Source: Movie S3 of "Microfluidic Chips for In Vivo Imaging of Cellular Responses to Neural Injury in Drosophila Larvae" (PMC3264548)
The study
The authors build microfluidic chips that hold living, unanaesthetised third-instar Drosophila larvae still under a microscope, and use them to film how neurons respond to injury, over seconds to hours.

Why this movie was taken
It is the uninjured reference for the axonal transport experiments (frame label "Before Injury"). RRa(eve)-Gal4 drives UAS-ANF-GFP in aCC and RP2 motoneurons, so the white spots are GFP-labelled dense core vesicles in axons of a segmental nerve. The intact larva is held mechanically in the short-term (SI) chip and imaged by spinning disk confocal with a 63x oil objective. Single greyscale panel; the printed arrow marks anterograde (away from the cell body) as rightward. The printed clock runs from 0.12 to 16.0 s. The caption gives 300 ms per frame, but the methods give about 5 frames per second, so the true interval is unsure. Scale bar 10 µm.

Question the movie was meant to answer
How do labelled vesicles behave in an uninjured axon: do they move or not, and if so in which direction and in what manner?

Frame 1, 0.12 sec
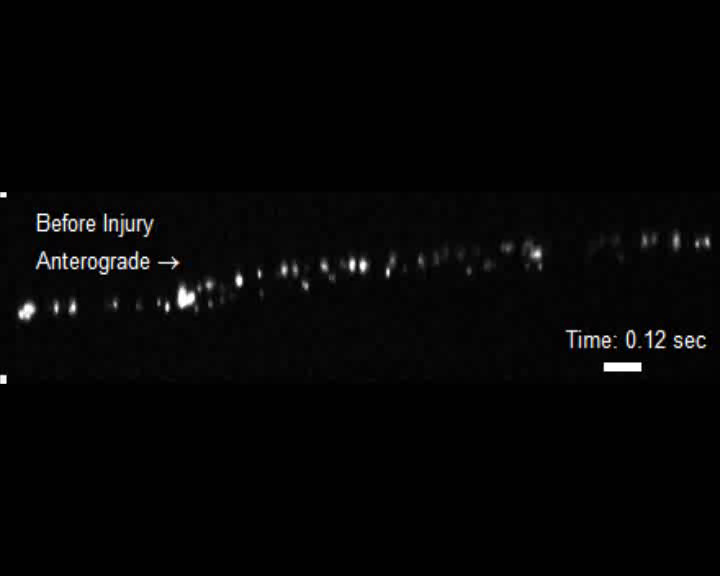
These are two kinds of motoneuron, aCC and RP2, supplying body-wall muscles through a segmental nerve of a living larva. Their cell bodies in the ventral nerve cord make ANF-GFP, a neuropeptide cargo that is packaged at the Golgi into dense core vesicles and must then travel along the axon to the neuromuscular terminals. In other work on fly motoneurons, kinesin-3 (Unc-104) gets these vesicles out of the cell body and speeds their outward runs, while kinesin-1 and dynein keep them moving both ways along the axon (PMC12772503), so one axon carries traffic in both directions. The movie asks which vesicles move, which way and how steadily, before any injury disrupts the tracks or motors.

At this instant, vesicles are spread along nearly 200 µm of nerve as discrete puncta, so the cargo is packaged rather than diffuse. Their spacing is uneven: some lie a few micrometres apart, as in the close-up, while a distal stretch holds almost none, or its axons leave the focal plane. The largest, brightest spots, toward the cell body, are probably several vesicles too close to resolve, perhaps paused together. Puncta set slightly to one side of the main row may lie in a neighbouring axon. One frame cannot separate moving vesicles from parked ones.

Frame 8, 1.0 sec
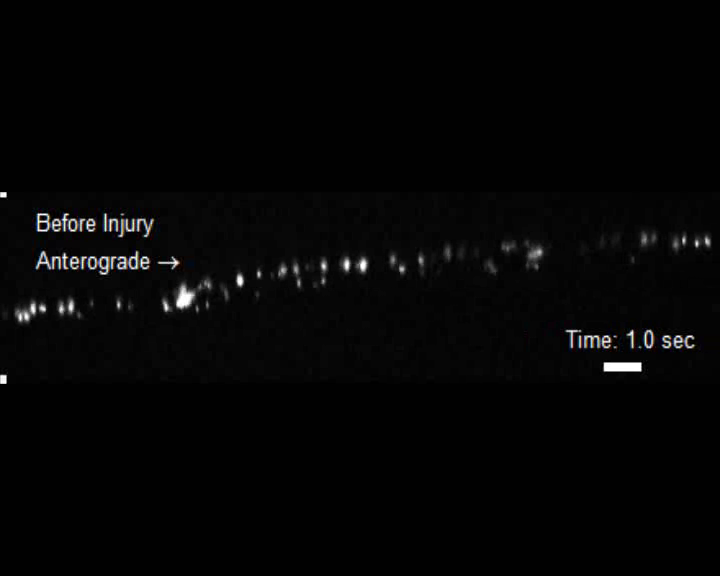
The motoneurons are moving some vesicles outward while others stay parked, so both states coexist within a few micrometres of nerve. Near the distal end, one bright punctum resolves into two: one vesicle stays put and its partner advances about 2 µm anterograde, while the vesicles just beyond hold position. That rules out the larva shifting as a whole and points to individual motor-driven runs, presumably by Unc-104. A fainter vesicle off the main row also steps outward, and a mid-nerve punctum splits similarly. The proximal bright spot loosens into several puncta, which supports the earlier guess of a cluster, whereas the largest one remains in place. One vesicle of a bright mid-nerve pair seems to slip back 1–2 µm, possible retrograde traffic.

The clock apparently counts sixtieths (0.48 is followed by 1.0), which fits the 5 frames per second of the methods. About 0.8 s would then have passed, making the distal run roughly 2–3 µm/s.

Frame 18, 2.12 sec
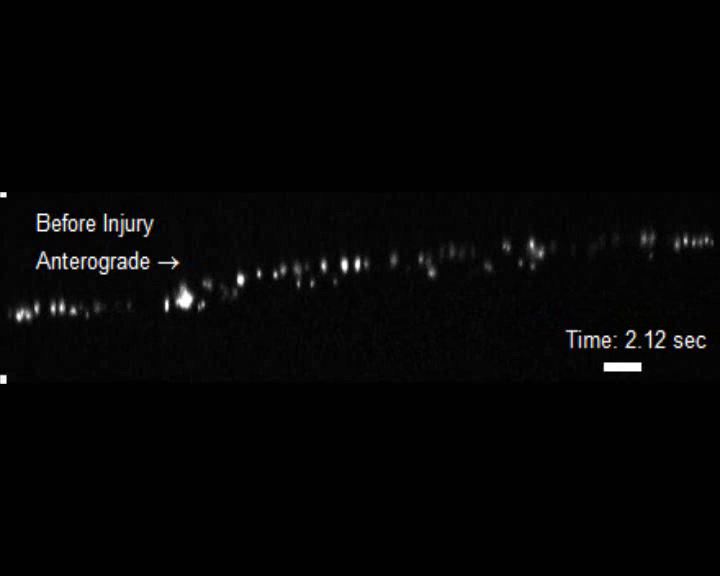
The motoneurons are now carrying individual vesicles several micrometres in both directions, past parked neighbours. A mid-nerve vesicle just off the main row, beyond the bright pair, travels about 8 µm anterograde without a visible pause and overtakes a stationary punctum. Near the cell body, a bright vesicle from the proximal cluster also covers about 8 µm outward, passing both members of a close pair. Nearer the distal end, the faint off-row vesicle continues its outward run by about 5 µm.

Toward the cell body, a dim vesicle runs back about 5–6 µm, stronger evidence for retrograde traffic than the earlier short slip. Mid-nerve, an off-row vesicle backs up about 3 µm and then pauses. These opposing runs, with many puncta fixed, exclude tissue drift and probably reflect kinesins and dynein working on intact microtubules. The parked vesicles, including the largest cluster, may be docked or have inactive motors, since passing cargo shows that the track is not blocked throughout.

Speed needs caution: the longest run works out at 6–7 µm/s at 5 frames per second, or about 4.5 µm/s at 300 ms per frame. Both are fast for dense core vesicles, so the speed stays provisional.

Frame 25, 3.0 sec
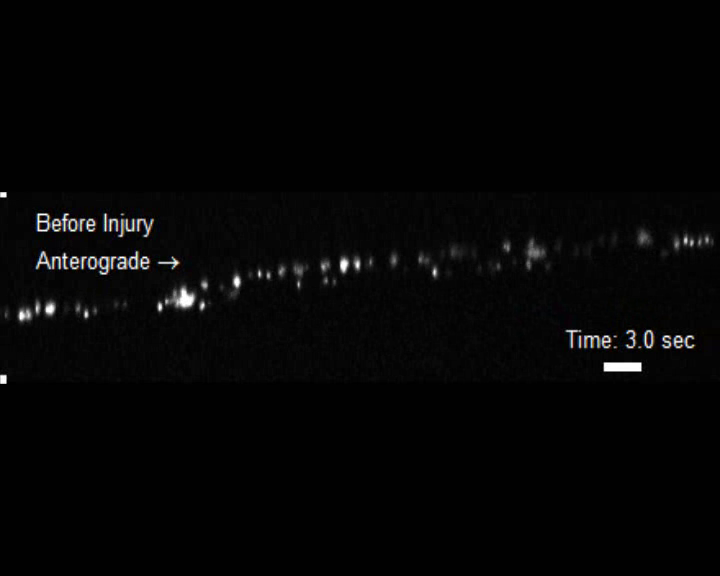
A single vesicle now changes direction. Mid-nerve, the off-row vesicle that backed up and paused turns and runs about 4 µm anterograde. It stands clear of its neighbours at the turn, so this is a true reversal and not two vesicles crossing; kinesin probably took over from dynein.

In the proximal nerve, opposing traffic runs through the same few micrometres. A dim vesicle heads back toward the cell body by about 5 µm and crosses two vesicles moving out by about 3.5 and 2 µm. None visibly stops where they meet, so they probably ride separate microtubules or separate axons, which this resolution cannot tell apart.

Nearer the cell body, one vesicle of a close pair travels retrograde 2–3 µm and overlaps its parked partner. The resulting bright spot therefore comes from two vesicles superimposed, not fusion or new cargo, and its broadening toward the cell body suggests the mover is starting to pass.

The largest cluster, which I had treated as parked, is only partly so: it now resolves into smaller puncta at its proximal side, and the vesicle beside it slips back nearly 2 µm. Some members probably re-engage motors while others stay paused.

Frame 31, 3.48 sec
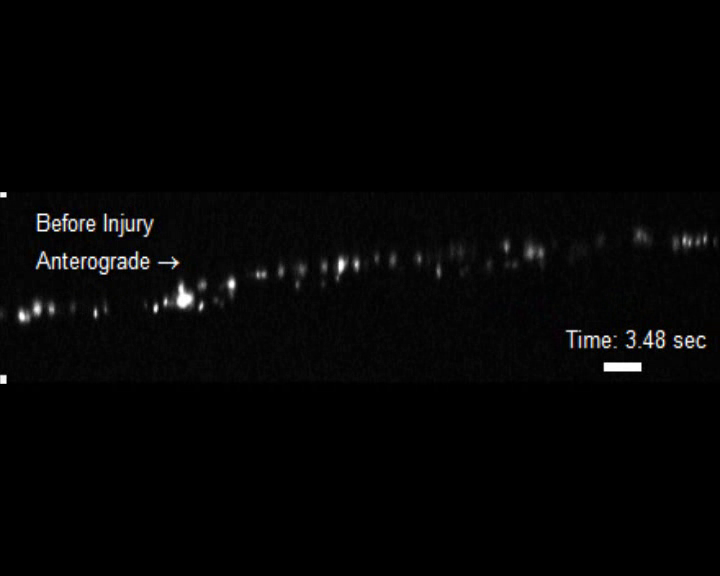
The motoneurons keep individual vesicles on directed runs past stationary ones, and one earlier inference is now tested. Near the cell body, the retrograde vesicle that had overlapped its parked partner emerges on the proximal side and runs about 3 µm in all, overlapping the next vesicle. The first spot dims and the second brightens, which confirms chance superposition rather than fusion. Slightly farther along, a bright vesicle and a dim companion both advance about 2.5 µm, keeping their spacing. They may share a microtubule or simply move at similar speeds.

Distally, the faint off-row vesicle that has been running outward since the start reaches the first of the parked row, overlaps it for about two images and carries on, covering about 6 µm to reach the second. A parked vesicle therefore does not block it, perhaps because it rides another microtubule or axon. The largest cluster draws together again, so its loosening was not lasting dispersal.

The parked distal row slips about 0.5 µm toward the cell body together, probably slight larval movement, so I was too firm in excluding drift; the longer opposing runs still require motors.

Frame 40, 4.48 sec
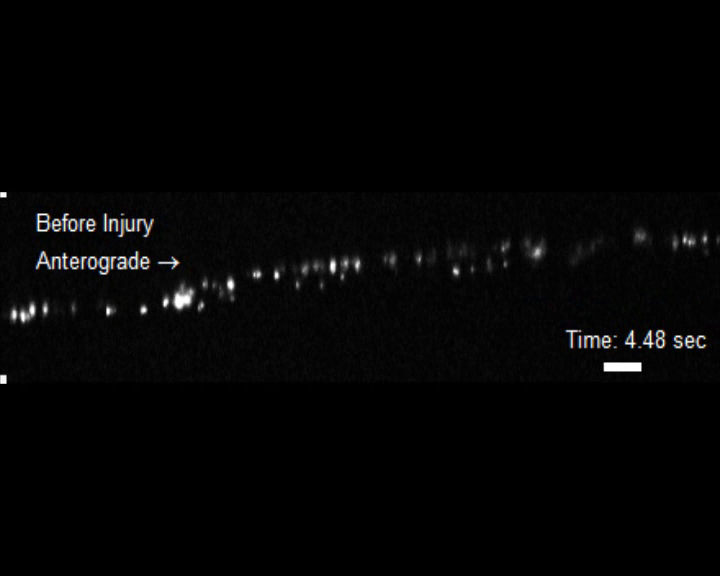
The motoneurons are sending vesicles in both directions at once through the nerve near the cell body. A bright vesicle runs anterograde about 3 µm and closes on a dimmer, slower one just ahead, while another, proximal to the largest cluster, runs retrograde a similar distance towards them. Both bright vesicles progress over successive steps while the punctum beside the cluster and others stay parked, so opposing motors, probably kinesin and dynein, are pulling them. Each averages roughly 3 µm/s at 5 frames per second, or 2 µm/s at 300 ms.

Distally, the faint outward runner threads past the rest of the parked row, gaining nearly 6 µm more, so it has now travelled over 20 µm since the start with no long stop. That is sustained kinesin-driven transport beside cargo that stays put.

Nearest the cell body, the superimposed spot resolves as one vesicle continues inward by about 2 µm, and two behind it drift inward by 1–2 µm past a stationary neighbour. Mid-nerve, one off-row vesicle advances nearly 5 µm and the one that reversed earlier comes to a pause, whereas one member of the bright pair backs off about 2 µm and uncovers its partner. The cluster reshapes but holds its place.

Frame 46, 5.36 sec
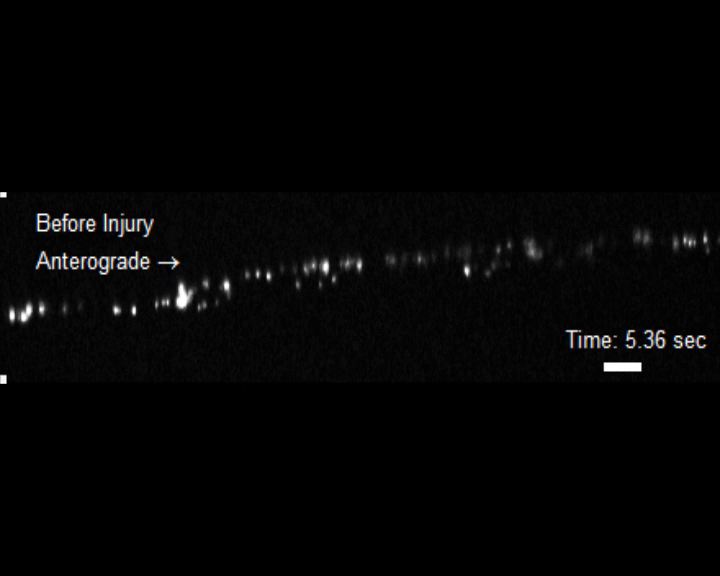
The motoneurons keep cargo moving both ways, with some runs now breaking into pauses and one turning round again. In the nerve near the cell body, the opposed bright vesicles halve their gap to about 4–5 µm but have not yet met. The dim anterograde vesicle gains roughly 1 µm, then stalls, while its bright follower keeps running and overlaps it. Farther along, an off-row vesicle likewise advances nearly 3 µm and stops. Mid-nerve, the off-row vesicle that reversed earlier and then paused turns a second time and runs back over 2 µm. Stalls and turns probably reflect motor detachment or a shift in balance between kinesin and dynein.

The punctum beside the largest cluster, which I called parked, resolves into three vesicles: one departs retrograde by about 2–2.5 µm while two remain. Just beyond the cluster, a punctum splits the same way as its distal neighbour also moves back about 2 µm, and the bright mid-nerve vesicle retreats similarly. The cluster reshapes around a retained core, so some parked spots are probably traffic pools whose vesicles can re-engage motors. The distal row holds still, making whole-nerve drift unlikely.

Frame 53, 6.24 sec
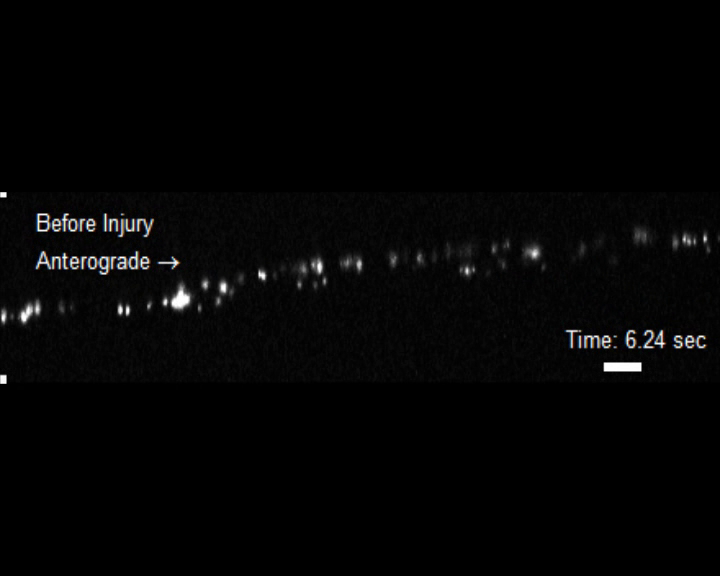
The motoneurons keep traffic running both ways, but the opposed vesicles near the cell body slow as they converge. They still have not met: the anterograde one gains about 1 µm and stalls in the last step, while the retrograde one covers about 1.5 µm, leaving a gap near 2 µm. Proximity could be slowing them if they share a microtubule, but random pausing would look the same.

Beside the largest cluster, the departing vesicle continues about 2 µm retrograde, while the two left behind close into one unresolved spot, so even stay-behinds shift. Just beyond the cluster, one of two adjacent vesicles runs anterograde about 3.5 µm and overlaps a dim punctum, which then looks brighter, while its partner stays fixed. Farther out, two vesicles converge into one spot as a third slips back 1–1.5 µm. Bright spots can thus form by superposition as well as lasting accumulation. The cluster flattens along the axon but keeps its core.

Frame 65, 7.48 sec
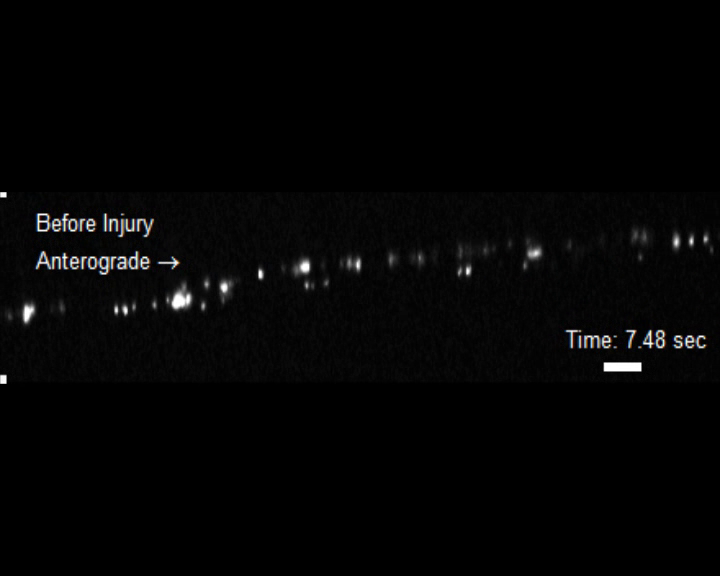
The opposed vesicles near the cell body now meet, overlap and separate again without either being held up for long. The most likely reading is that they pass: one then continues about 2 µm toward the cell body while the other sits slightly ahead of the meeting point. Their similar brightness means a reversal cannot be excluded, but passing would weaken my idea that proximity was slowing them. Behind them, another vesicle runs retrograde about 4 µm, and one that began beside the largest cluster follows it, while the cluster keeps its core.

The bright mid-nerve vesicle barely moves at first, then accelerates retrograde about 3.5 µm and catches a dimmer companion that left ahead of it. Dynein probably gained control after a pause. Just off the row, one vesicle creeps outward about 2 µm, whereas a faint distal one covers about 7 µm anterograde. In the distal row, the second vesicle, parked since about 1.0 s, backs off about 2 µm late on and overlaps the innermost one, so a pause of several seconds can end in retrograde movement. Such differing speeds on neighbouring tracks suggest that motor engagement varies from vesicle to vesicle.

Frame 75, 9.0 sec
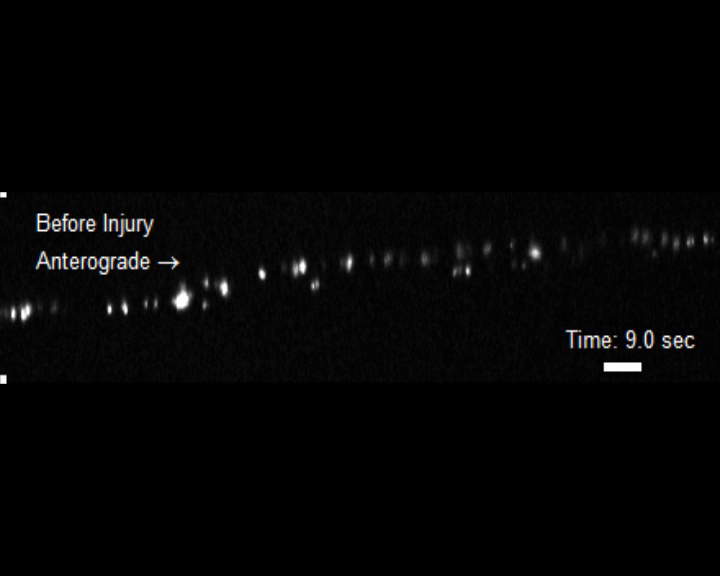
The motoneurons keep mobilising vesicles from the distal row I had been treating as parked. The vesicle that had just backed onto the row's innermost punctum separates on its proximal side and runs on about 3 µm at a fairly even pace, leaving the innermost one in place. It has therefore passed a parked neighbour after a long pause of its own. Late in the interval the next punctum begins to split, with part moving back. Just off the row, two faint vesicles move outward, one by nearly 4 µm, so the nerve is not drifting and dynein probably drives the departures. Pausing there is therefore reversible, and a bright stationary spot can be several vesicles superimposed.

Retrograde runs predominate nearer the cell body. Two vesicles on the proximal side of the largest cluster each retreat about 2 µm, keeping similar spacing, while the cluster's core stays put. The most proximal bright spot sheds a vesicle inward by over 3 µm, mostly in the later steps. Mid-nerve, two off-row vesicles converge from opposite directions and overlap; whether they will pass is unclear.

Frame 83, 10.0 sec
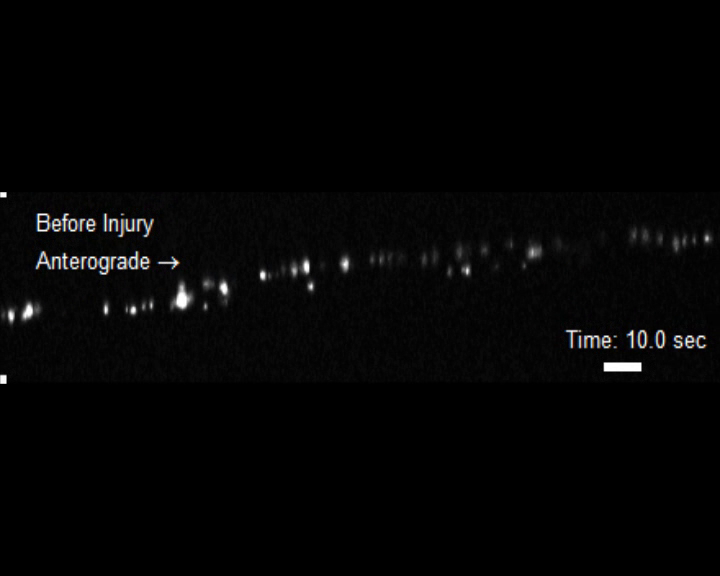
The motoneurons send vesicles out of apparently parked spots in both directions, while a faster distal run comes to a halt. There, a faint off-row vesicle travels about 5 µm anterograde, then barely advances once it overlaps a stationary row vesicle. Probably its kinesin run ends there, though capture and chance overlap look alike so far. The next punctum outward splits slowly, one vesicle moving back and the other out by over 1 µm each, so members of one spot can be under opposite motor control.

Mid-nerve, the bright pair holds until late, then loosens: its distal member advances about 1 µm as dim vesicles appear a few micrometres on the proximal side, probably departing retrograde. The two converged off-row vesicles remain superimposed and slip back about 1 µm, without visibly passing.

Nearer the cell body, one vesicle gains about 2.5 µm anterograde while flanking puncta drift back about 1 µm, and the vesicles farthest inward close on the proximal bright spot. The largest cluster keeps its core.

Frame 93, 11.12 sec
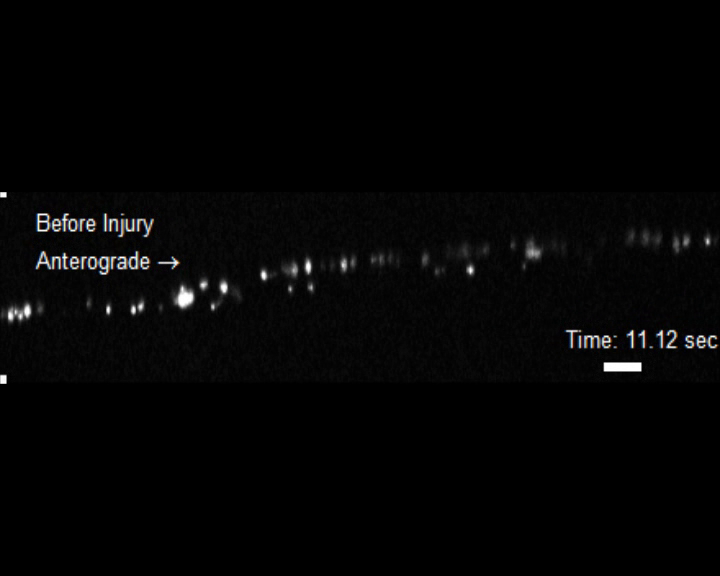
The motoneurons release several vesicles toward the cell body from spots that keep a vesicle in place. Clearest is mid-nerve, where the superimposed off-row vesicles separate: one runs about 5.5 µm retrograde at an even pace while the other stays put. This fits the two having passed, although a reversal could look the same. Farther out, a dim off-row vesicle also runs steadily retrograde, covering about 6 µm before it overlaps a bright off-row punctum. Steady progress without visible stalls fits sustained dynein pulling.

In the proximal nerve, a dim vesicle leaves a stationary punctum and runs about 4–5 µm inward, slowing at the end. The most proximal bright spot again loosens as one member moves back about 2 µm.

Outward movement continues on a smaller scale: late on, a bright mid-nerve spot broadens and splits, with one part about 2 µm farther out. Distally, one row vesicle moves back about 2 µm onto its neighbour, which then appears brighter, while the outermost vesicle holds still. The largest cluster keeps its core, so paused and mobile pools still coexist.

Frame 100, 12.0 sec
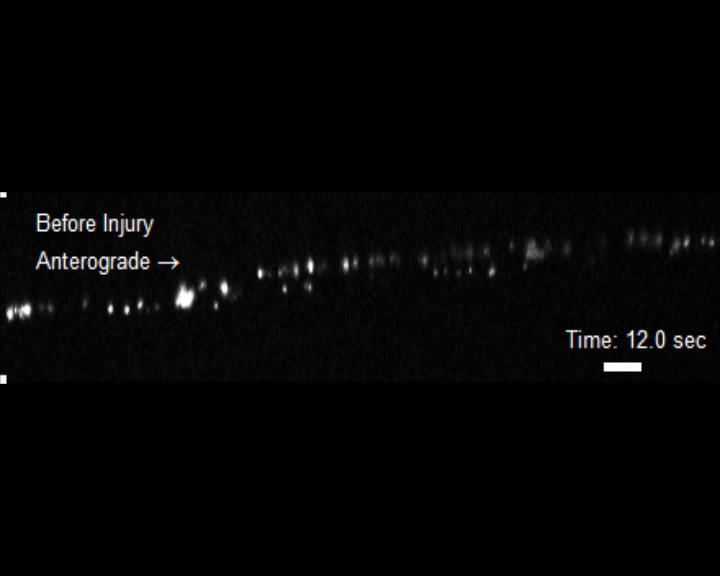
The motoneurons break up another apparently parked spot, this time in both directions. It is the bright off-row punctum, well beyond the pair that separated earlier, which the dim retrograde vesicle had just reached. It resolves into several vesicles: one runs about 5.5 µm anterograde at a fairly even pace, one stays put, and a dimmer one appears about 3 µm toward the cell body. That dim one keeps the line and pace of the earlier arrival, so it has probably passed straight through, while the anterograde one is a real departure from the spot. Two off-row vesicles farther in keep their places 2–3 µm apart.

The largest cluster takes cargo in. A vesicle beside it moves back about 3–4 µm and merges with its edge, leaving a dimmer punctum behind. That supports exchange with a persistent core, though whether the newcomer is captured or passing is unclear.

Nearer the cell body, one member of a pair retreats nearly 2 µm while its partner stays. Distally, the outermost punctum, previously still, splits into two vesicles about 2 µm apart.

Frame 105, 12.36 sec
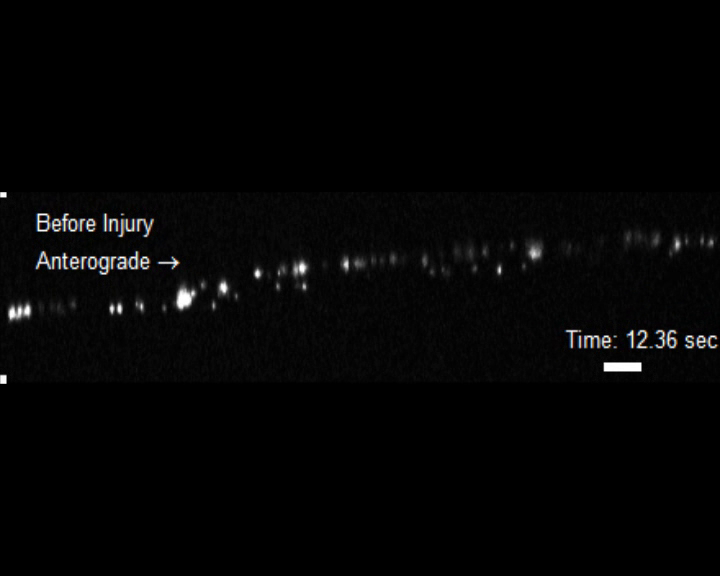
The motoneurons continue two-way traffic in short runs, and retrograde movement predominates in several places. Nearer the cell body, two bright vesicles halve their separation to about 2 µm. Most of this comes from the distal one, which retreats nearly 2 µm while its partner edges out by under 1 µm, so opposing motors probably drive them. A dim vesicle farther inward runs steadily back about 3 µm, roughly 5 µm/s at 5 frames per second or 3 µm/s at 300 ms, so its speed remains provisional.

Mid-nerve, a main-row vesicle and two off-row vesicles retreat together by about 1.5–2 µm. Slight local tissue movement may contribute, although a main-row punctum between them keeps its place and the outermost mid-nerve off-row vesicle advances about 2 µm. Distally, one vesicle moves back about 2 µm late on and overlaps its neighbour, forming a brighter spot, again by superposition. The most proximal spot resolves into three vesicles, while the cluster keeps its core.

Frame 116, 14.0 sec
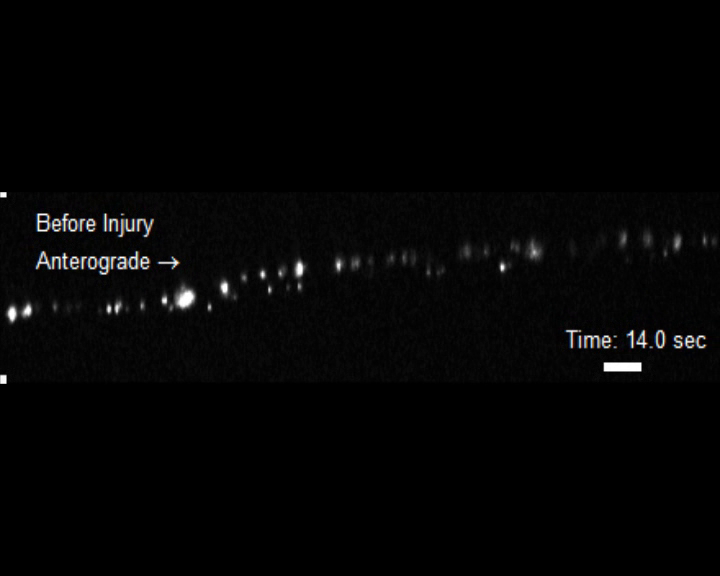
The motoneurons release more vesicles from apparently parked spots, mostly toward the cell body. Between the largest cluster and mid-nerve, one bright punctum splits both ways: one vesicle runs back about 3.5 µm and the other out about 1.5 µm. Closer to the cell body, a vesicle leaves a stationary partner and runs back about 5 µm until it overlaps another, and a dimmer one follows it out of the same spot. Farther in, a dim vesicle covers over 4 µm retrograde and then nearly stalls. One motor may dominate briefly before disengaging or meeting opposition.

A dim vesicle on the cluster's distal side closes in on it and disappears into its glow, then the proximal edge spreads and sheds material retrograde. This fits through-traffic past a persistent core, though whether the same vesicle emerges cannot be told.

Mid-nerve, an off-row vesicle runs about 7 µm anterograde and catches a brighter one, while nearby main-row vesicles disagree: one leaves its spot outward by about 3 µm and another backs off a similar distance. Distally, one vesicle moves back steadily by about 2 µm and another overlaps a bright, stationary neighbour. That fixed neighbour argues against drift.

